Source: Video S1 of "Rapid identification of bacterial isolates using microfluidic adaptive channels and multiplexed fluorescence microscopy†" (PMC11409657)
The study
The authors build a two-layer PDMS-on-glass chip. A pressurised control layer presses down the ceiling of a flow channel; sample pushed in at enough pressure lifts the ceiling slightly, leaving a shallow region intended to trap bacteria for fluorescence imaging.

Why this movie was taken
Videos S1 and S2 show the channel and flowing cells without and with feedback control of channel pressure; S1 appears to be the one without. Cells are paraformaldehyde-fixed bacteria in PBS (probably E. coli; the species is not stated for this video), stained with the membrane dye Nile red to show cell outlines. One greyscale fluorescence panel, 100x objective, 238 frames. PDMS can also fluoresce faintly. Frame interval, flow direction and chitosan coating are not stated for this video. Scale bar 10 µm.

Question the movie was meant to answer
How do the channel and the bacteria in it behave over time as sample is infused under this pressure condition?

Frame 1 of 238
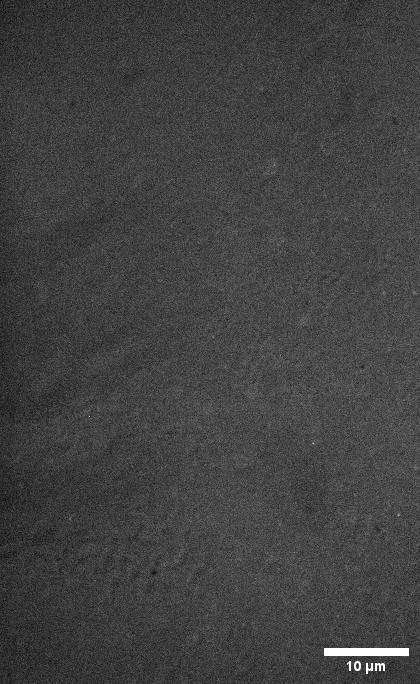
The system is a suspension of paraformaldehyde-fixed bacteria, probably E. coli, about to be pushed into a channel with a flexible PDMS ceiling. Fixation crosslinks the cells' proteins, so they cannot swim, grow or divide, and any movement will be imposed by flow, Brownian motion or contact with the walls. Nile red partitions into lipid and fluoresces strongly there, so each cell's envelope should appear as a bright rod outline, typically about 1 µm wide and a few micrometres long. The control layer presses the ceiling toward the glass while sample pressure lifts it. The gap should therefore decide whether cells are excluded, held flat or swept through, and the movie tests how steady that balance is, apparently without feedback.

At present no bacterium is recognisable here: no rod or outline stands out from the weak, diffuse glow, and the few bright specks are too small to be whole cells and are possibly debris or dye aggregates. The glow could come from PDMS, unbound dye or out-of-focus cells. The ceiling is probably still down on the glass, keeping cells out, but an open channel that cells have not yet reached would look similar, and one frame cannot show whether fluid is moving.

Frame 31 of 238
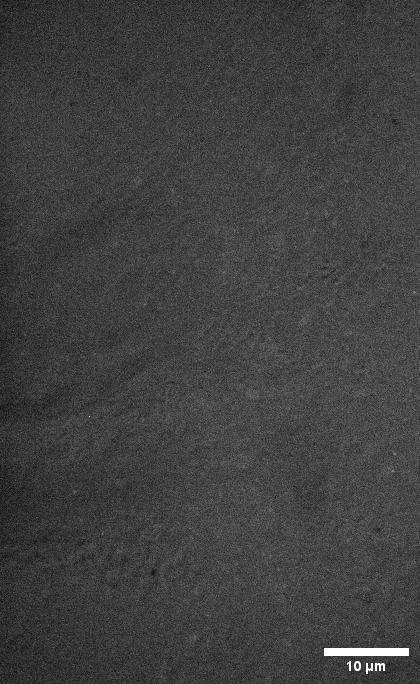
No bacteria have reached this part of the channel in a form we can recognise: no Nile red-outlined rod, and no streak from a cell swept past during an exposure, appears by frame 31. The faint mottling and small dark marks keep their places, so they probably belong to the PDMS, the glass or the optics rather than to the suspension. The diffuse glow also shows no lasting rise, as might be expected if dyed fluid or out-of-focus cells were filling a deepening gap.

This fits a ceiling still held down, with sample pressure not yet high enough to lift it here, but it does not exclude an open, cell-free channel. Most bright specks come and go without a traceable path, so they now look more like camera noise than the debris suggested earlier, and they give no evidence of flow. One speck stays put and could be a stuck particle or a hot pixel.

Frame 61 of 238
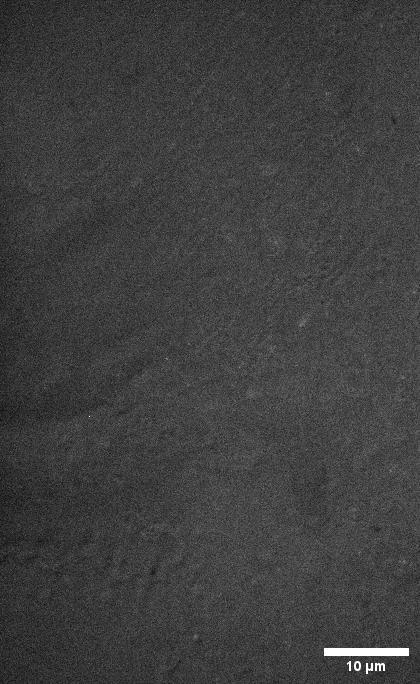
The channel still carries no recognisable bacteria here. No Nile red-outlined rod or flow streak appears up to frame 61, and the fixed mottling persists. The diffuse glow falls slowly and steadily, by about 4% since frame 1, as expected if PDMS or dye in the light path is bleaching. Dyed suspension filling a deepening gap would probably have raised the glow or brought cells into view, so the ceiling most likely remains down on the glass, although an open channel holding only cell-free fluid remains possible.

One faint, slightly elongated patch right of centre, roughly 1–2 µm long, stands out a little better than at frame 31 but keeps its place. It lacks a clear envelope outline and was already weakly present, so it is more likely surface texture or stuck material than a newly arrived cell, though a dim, out-of-focus bacterium or fragment cannot be ruled out. Because it does not move, it gives no sign of flow. The lone fixed speck is one pixel wide and never changes, so it is probably a camera defect.

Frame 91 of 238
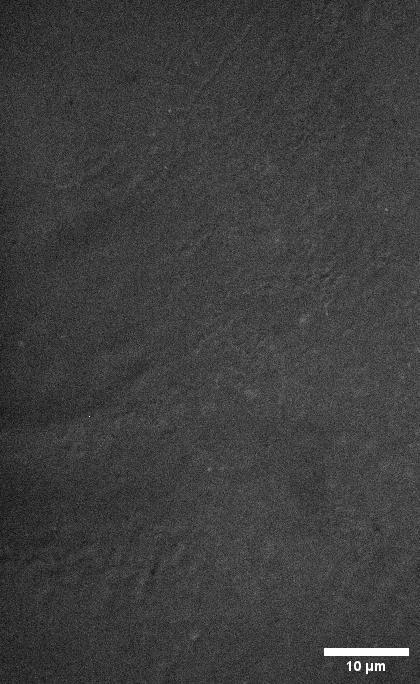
The channel gains no cells between frames 61 and 91, but its surface may be starting to move. No Nile red-outlined rod or flow streak appears, so the fixed bacteria are still either kept out of this stretch or have not yet reached it. The diffuse glow falls by another 2%, which is probably continued bleaching. The fine ridges and dark marks stay in place sideways, to within about 0.1 µm, yet their light-and-dark pattern drifts gradually away from its starting form, unevenly across the field. A ceiling slowly leaving the focal plane would do this, and so would a slow focus drift. A ceiling still close to the glass remains the likeliest state, although a stationary, cell-free film of fluid would look much the same.

The faint elongated patch right of centre also stays put and is, if anything, less distinct now. That weakens the case for an arriving bacterium and favours surface texture or stuck material whose contrast shifts slightly with focus or noise. Other small specks appear briefly without a traceable path, so they still give no evidence of flow.

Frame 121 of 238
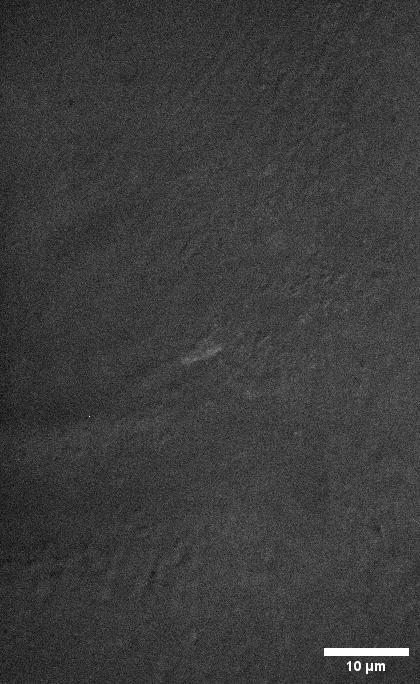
A fixed bacterium has now entered and come to rest, which gives the first direct evidence of flow. It appears at the edge of the field at frame 95, is about 8 µm further in at 96 and still further at 97, and stops at 98, roughly 20 µm from where it entered. At 96 it is tilted, with one pole sharp and the other blurred out of the focal plane, so the gap on the entry side must be deeper than the cell's width. From 98 a rod about 5 µm long lies flat and in focus and holds its position and angle through frame 121, so it is probably pinned where the ceiling comes down to about a cell's width, or stuck to the glass.

While stationary, its Nile red signal halves in about four frames and then fades more slowly to a faint outline. Because the shape stays put without spreading blur, photobleaching is likelier than defocus. Dye leaching into PDMS, known to absorb Nile red [PMC7961674], could contribute.

The earlier view that the ceiling was resting on the glass is weakened: the gap may already have been open but empty.

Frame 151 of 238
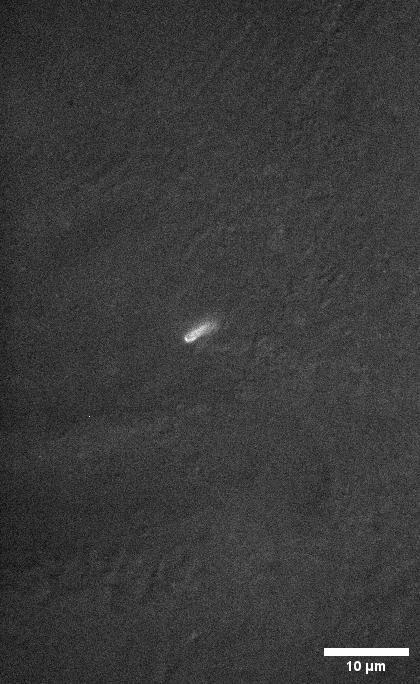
A second fixed bacterium has entered the channel after the first had almost faded from view. The first cell's Nile red outline keeps weakening. At frame 131 its outline breaks into an ill-defined patch that has turned and shifted by 1–2 µm, and a faint, shorter remnant lingers to about 144. Bleaching accounts for most of the loss, but the shift suggests the cell also loosened or tipped partly out of focus.

At frame 145 a new cell arrives as a bright body with a blurred tail pointing back toward the side where the first cell entered. By 146 it is a saturated rod, 4–5 µm long, about 3 µm from the old resting place. The tail shows motion during the exposure, and bleached dye would not be expected to recover, so this is a fresh cell carried in by the same flow. It halves in brightness in about five frames, much as the first did, consistent with photobleaching. One pole is sharply outlined and the other blurred, so it is probably tilted in a gap deeper than its width. Two cells stopping this close together suggest that the ceiling narrows to about one cell width here.

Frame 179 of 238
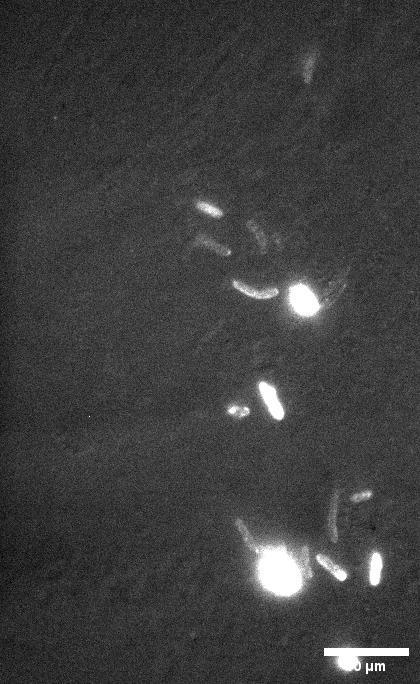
The channel has begun accumulating fixed bacteria, from one visible cell to roughly fifteen. They cannot divide, so every addition is delivered by flow. The second cell fades in place through frame 163 and turns at 164. A bright new rod lodges at 162, two more at 164, and others follow every few frames. Cells gather along a rough line across the channel, while the side from which the first cell entered stays empty. Tracks at 173 and 177 run in from that side and end at lodged cells. Cells therefore probably pass freely where the gap is deeper and stop where the ceiling comes down to about one cell width. In the middle of the field this catch line lies about 4 µm further in than the first two resting places, so the ceiling may be lifting slowly.

Many rods lie flat and in focus, and one long rod stays put from frame 165 to 174 before rotating slightly by 179. Neighbours shift or turn as newcomers arrive beside them, so cells are held loosely. Residents dim within about five frames while newcomers shine, which strengthens the photobleaching reading.

At frame 179, saturated rounded masses 3–6 µm wide, some overlapping dimmer rods, are probably clumps or stacked cells.

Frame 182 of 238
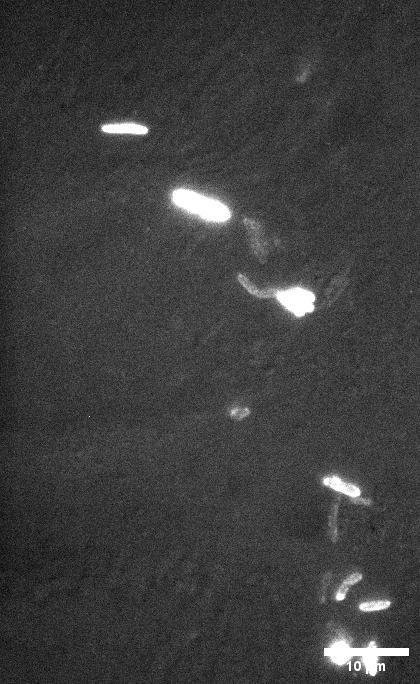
The channel is now exchanging fixed bacteria rather than simply accumulating them: a dozen or so remain, but individuals arrive, shift and leave between consecutive frames. One bright rod lodges at the upper left at frame 180, and a rod-shaped mass about 7 µm long, perhaps too wide for one cell, lands beside dim residents at 181. The large lower mass shrinks at 180 and is gone at 181, uncovering a dim, bent cell (or two end to end) that stays put until it too vanishes at 182. The mass therefore probably lay over that cell, supporting a gap deeper than one cell width, with the lower layer gripped more firmly.

At 182, two lower-right rods appear to have turned and moved about 3–4 µm, although replacement is possible. Several dim cells hardly move meanwhile, so restraint is patchy. An unsteady ceiling or pulsed flow could cause these abrupt changes; local adhesion or cell collisions could also contribute.

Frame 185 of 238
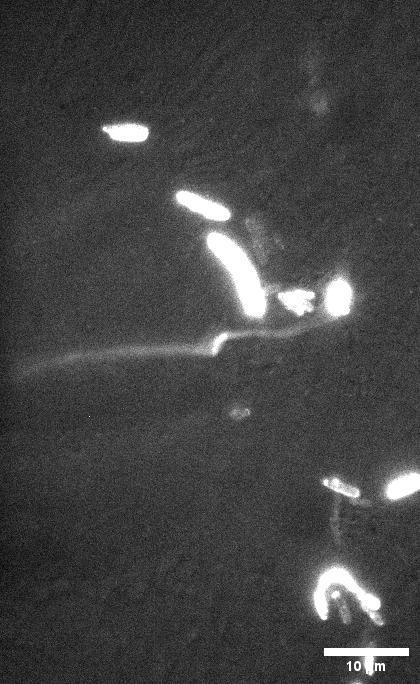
Flow is again caught carrying fixed bacteria through the channel, as at frame 177. At frame 183 a smear over 20 µm long, many times a cell's length, marks a cell crossing mid-exposure; by 184 it is gone. At 185 a nearly 40 µm track has a bright kink, where the cell probably paused against the wall or ceiling. The track meets a new rounded mass, perhaps the same cell stopped and tilted on end. Both begin on the side where the first cells entered, so they fit flow toward the catch line, although a single smear does not show direction.

A cell filament or end-to-end chain lodges at the lower right at 183 as an S about 11 µm long, holds at 184, then forms an arch by 185. It probably flexed and swung in the flow, although replacement is possible. At 185 another curved, roughly 10 µm cell or chain lands across the dim bent resident, and the fading upper-left rod brightens and widens, probably because a newcomer landed on it. The gap therefore admits stacked, mobile cells alongside firmly held ones, supporting uneven confinement.

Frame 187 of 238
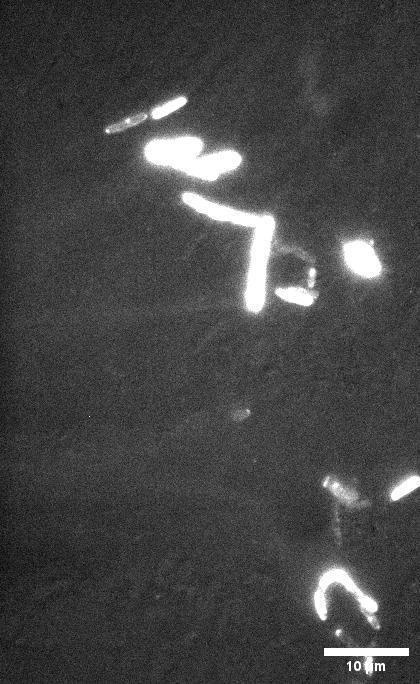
Flow is rearranging the fixed bacteria within a gap that grips some and lets others slip. At 186 the bright upper-left rod is replaced by a dim outlined rod and a bright one end to end, supporting the earlier reading that a newcomer had landed on the fading cell. A saturated mass lodges beside them, and a second joins it at 187, so occupants probably obstruct and catch later arrivals.

The curved chain bends further at 186. By 187 it appears to have straightened and joined its neighbour, which now spans about 10 rather than 7 µm. Fixed cells cannot grow, so sliding, a newcomer or replacement must account for this.

The rounded mass vanishes at 186; another sits about 5 µm away at 187, moved or new, so any stop there was brief. A roughly 40 µm track at 186 turns sharply toward the arch, suggesting that flow bends around obstacles or uneven ceiling contact. The arch stays put, dimming slightly, so it remains better anchored.

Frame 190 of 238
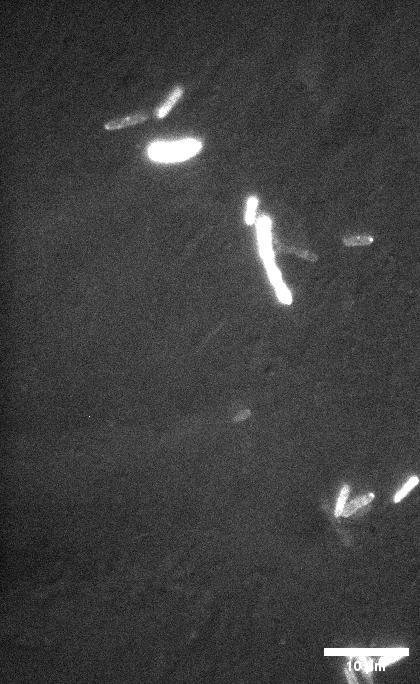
The flow is now stripping fixed bacteria from the channel faster than it replaces them, mostly in one abrupt step. When the rounded mass leaves at frame 188, a dim rod remains whose bright pole already showed at the mass's edge. The mass therefore probably lay over this cell, again suggesting a gap deeper than one cell.

At 189 the slanted 10 µm body separates into pieces of about 6 and 3 µm, so it was more likely cells end to end than a single filament. By 190 the longer piece has gone and the shorter one has turned.

Several occupants change together at 190: one saturated mass and the arch vanish, an upper rod rotates, and the long vertical body bends, its lower end swinging about 4 µm while its upper end stays pinned. A pressure pulse or brief ceiling lift would explain this better than separate detachments. The arch, already narrowing at 189, was less secure than I suggested. A few dim cells stay put, and a newcomer lodges beside one at lower right, so grip remains patchy.

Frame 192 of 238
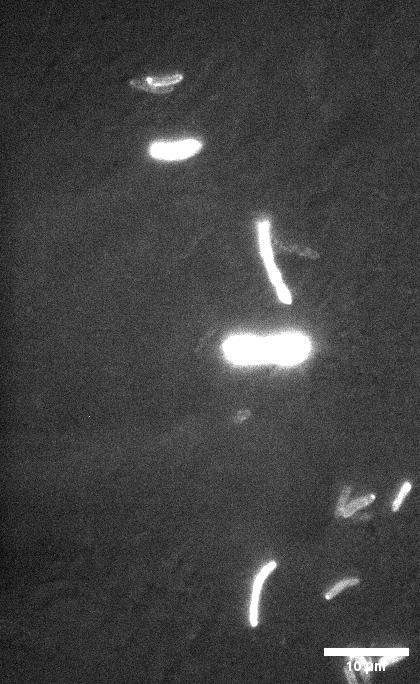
Flow is again delivering fixed bacteria as well as removing them, so the net loss at frame 190 was brief. At 191 the two upper rods seem to have shifted 3–5 µm and now overlap, although replacement is possible. At 192 the short rod beside the long body and the dim cell to its right are both gone, while a saturated two-lobed mass about 10 µm long, a curved body about 8 µm long and a dimmer curved cell appear. Losses and arrivals within one frame fit a surge of flow, perhaps with brief ceiling lift. The dimmer newcomer may be a partly bleached cell relocated from elsewhere, or simply a weakly stained one.

The long body and the lower-right V of cells hold their places, so grip remains patchy. Both the long body and the upper saturated mass narrow as they dim in place, which is probably glare receding as the dye bleaches. Earlier mass widths were therefore probably overestimated, making width alone weak evidence for stacking or a deep gap.

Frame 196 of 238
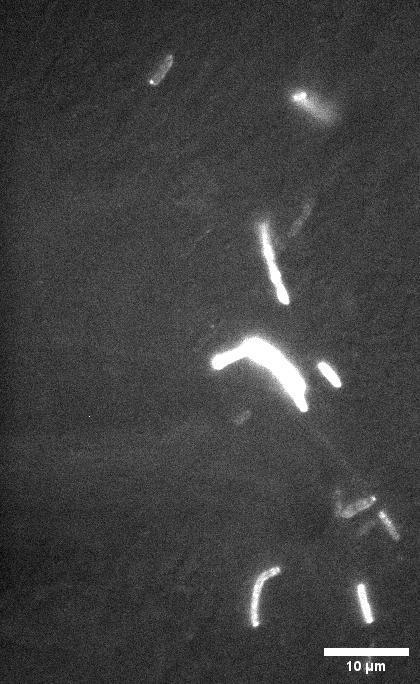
Flow is reorganising the trapped fixed bacteria in bursts, with brief holds between, and the place where cells stop is moving deeper. At frame 193 the upper saturated mass leaves, the dim cell beside the long body swings upward through a large angle, and the two lower-right rods turn or are replaced, which again fits a shared surge. A newcomer stops in the upper part of the field over 10 µm further from the entry side than the mass just lost. It has one pole sharp and the other blurred and holds through 196, so it is probably tilted and gripped at one end.

The two-lobed mass narrows in place through 194, a short rod lands on it at 195, and by 196 a bent body about 14 µm long replaces it while the rod has turned and moved aside. Stuck cells probably slid or hinged apart, although an arrival or replacement is possible. A faint streak beyond its tip probably marks a passing cell.

As the long body dims, constrictions emerge, favouring a chain of cells over one filament. Its upper end dims and softens from 195 while its lower end stays saturated and sharp, so that end is probably tipping into a deepening gap. The lower-right V persists, so grip remains uneven.

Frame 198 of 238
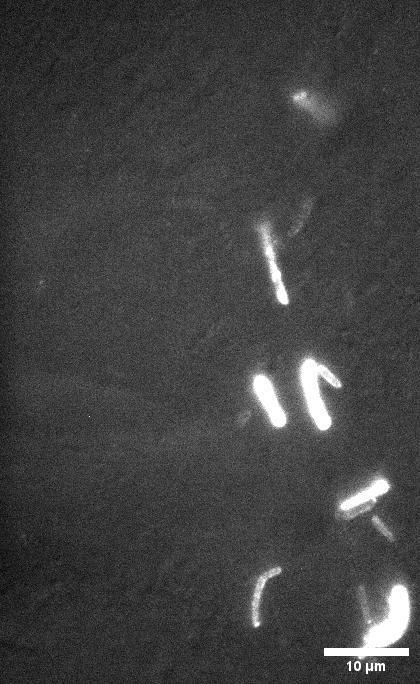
Flow is still exchanging fixed bacteria in bursts, now splitting an assembly while sparing its neighbours. At frame 197 two saturated, nearly parallel rods, about 7 and 8 µm long, replace the bent body. Their summed length is close to its 14 µm, so loosely stuck cells probably came apart and swung round, though two arrivals could look the same. The short rod touching one of them does not move and merely dims, so drag did not overcome its grip.

A bright newcomer also lodges alongside a faded lower-right resident at 197, which probably acts as an obstacle that catches cells. At 198 the outlined upper-left cell is gone and a saturated curved mass lands at lower right. The rod beside it dims abruptly, faster than its neighbours bleach, so it was probably nudged out of focus or swapped.

The curved body and tilted cell hold and fade. The long chain also keeps its place, but its upper end spreads into a soft blur by 198 while its lower tip stays sharp. A shift of the microscope's focus would have blurred both ends, so the gap is probably opening under one end of a cell chain still pinned at the other.

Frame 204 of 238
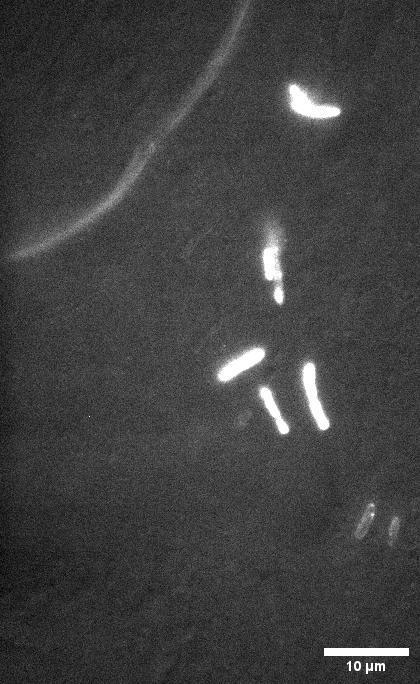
Flow is still exchanging fixed bacteria in bursts, and it now dislodges a long-held group at lower right. At frame 199 the saturated mass there gives way to a hairpin loop, probably a folded chain or filament, though replacement is possible. The curved body nearby swings and changes its bend at 200, then leaves at 201. At 203 the loop goes from its place and the V breaks up, leaving one dim, outlined cell, probably the bleached resident turned by the flow. A second dim cell sits beside it at 204.

Elsewhere cells still arrive: a rod lodges on the long chain at 200, and an oval mass at 202 is replaced at 204 by a flat 6 µm rod, perhaps the same cell tipping over. A saturated bent body replaces the tilted cell at 204. The long chain's upper end blurs further while its lower tip stays sharp, so the gap there is probably still deepening.

Broad arcs at 203 and 204, the latter over 40 µm long, probably mark cells crossing mid-exposure. They run in from the entry side and bend toward the top of the field, whereas the tracks at 177, 186 and 189 bent the opposite way. The flow therefore probably divides around the catch line, and the shallow stretch steers cells to either side.

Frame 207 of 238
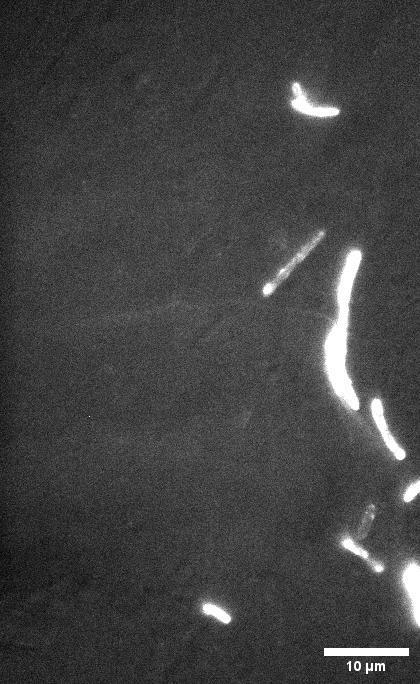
Flow is pushing the fixed bacteria deeper into the channel, in two surges separated by a near-hold. At frame 205 two rods leave the central trio. The shorter one, with its off-centre constriction, probably relodges about 20 µm away against a bleached resident, since a similarly constricted body appears there. At 207 a rod matching the trio's last member lies about 9 µm further along, while a new 19 µm body, probably a chain, lodges just behind it. Replacement remains possible, but these shifts agree with the direction in which the first cells entered. In the middle of the field, cells now come to rest about 10 µm deeper than around frame 179, as expected if the ceiling is lifting and the one-cell-wide gap is retreating into the channel.

At 206 a long arc leads toward a saturated mass, probably a passing cell or clump that stopped. It leaves by 207, uncovering the constricted cell and resident unmoved, so the gap is probably deeper than one cell there. The long chain, half blurred through 206, seems to lose its attached rod and swing flat and into focus about its lower end. The upper body, dimming in place, resolves into two touching cells rather than one bent cell.

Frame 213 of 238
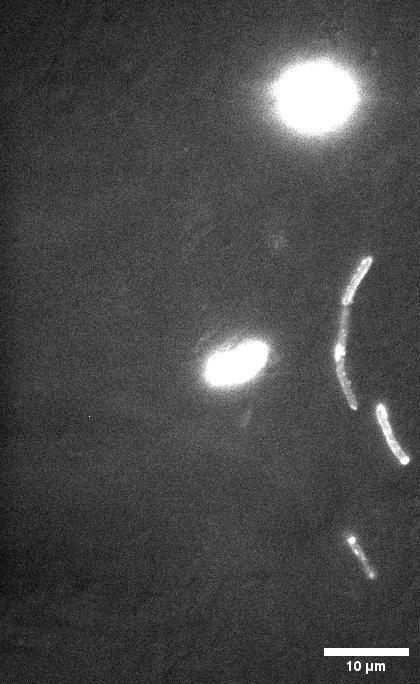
The channel is probably deepening locally, so fixed bacteria lose their grip there while neighbours stay pinned. From frame 210 to 212 the upper pair blurs from one end while its other tip stays sharp. The long body and lower-right cells remain in focus, so these cells are probably tilting into a deeper gap, not following a focus shift.

Passing cells may also dislodge residents. At 208 a streak ends in a saturated mass on the constricted cell; by 209 the mass and bleached resident are gone and that cell has turned slightly. At 211 a smear much brighter than the faded diagonal chain reaches its position, and by 212 both have gone, suggesting a collision.

At 213 a saturated body about 10 µm across covers the upper pair, probably a clump, though glare enlarges it; an oval mass lodges nearer the centre. As the long body bleaches in place, its junctions emerge, supporting a chain of cells.

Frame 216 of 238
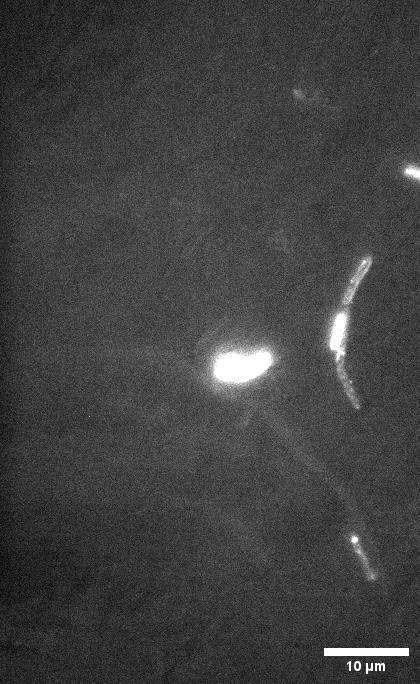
Flow keeps swapping loosely held fixed bacteria while the better-gripped cells stay put. From frame 213 to 215 the upper clump shrinks in place, probably as its Nile red bleaches and its glare recedes. At 216 it is gone in one step, too abrupt for that fading, so it was probably swept away. A dim remnant with one brighter tip remains where the clump's edge had looked pointed. This is probably part of the tilted upper pair, still held beneath, which supports a local gap deeper than one cell.

At 214 a bright rod about 4–5 µm long lodges along the long chain's middle without bending it, while a streak runs past the curved rod just beyond. That rod is gone at 215, so a passing cell or the same surge may have freed it. Another rod lodges at the right edge.

At 216 the central mass turns slightly as a track about 20 µm long curves from near it toward the unmoved lower rod, consistent with flow toward the lower right. Retention remains local.

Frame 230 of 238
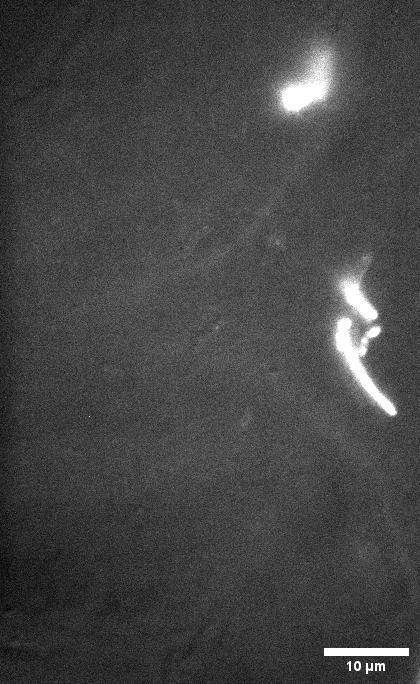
The flow of fixed bacteria divides around a stretch where the ceiling probably sits lowest. At frame 223 several tracks fan out from the entry side, some curving toward the top and others toward the lower right. At 228 two tracks outline both branches, with the long chain between them, bowed toward the split.

The chain behaves like a catcher at the edge of this pinched zone. It holds and bleaches in place while an oval mass lands on its middle at 224. By 230 a 12 µm body, a half-blurred rod and a beaded fragment have lodged there, hiding or displacing its lower part.

In the branches the gap is probably deepening. The lower-right rod loses focus in one step at 219, as the mass beside it moves to the field's edge, while the chain stays sharp. The central mass is gone at 217; a curved body takes its place at 218, blurs at one end by 222 and has almost vanished at 223. The upper site swaps partly out-of-focus cells, empties at 227 and refills at 228. The ceiling's fine relief has also blurred over most of the middle of the field. The glow there has risen by roughly a fifth since frame 161, although it had fallen steadily until then, as expected if dyed fluid and out-of-focus cells fill a deeper gap.

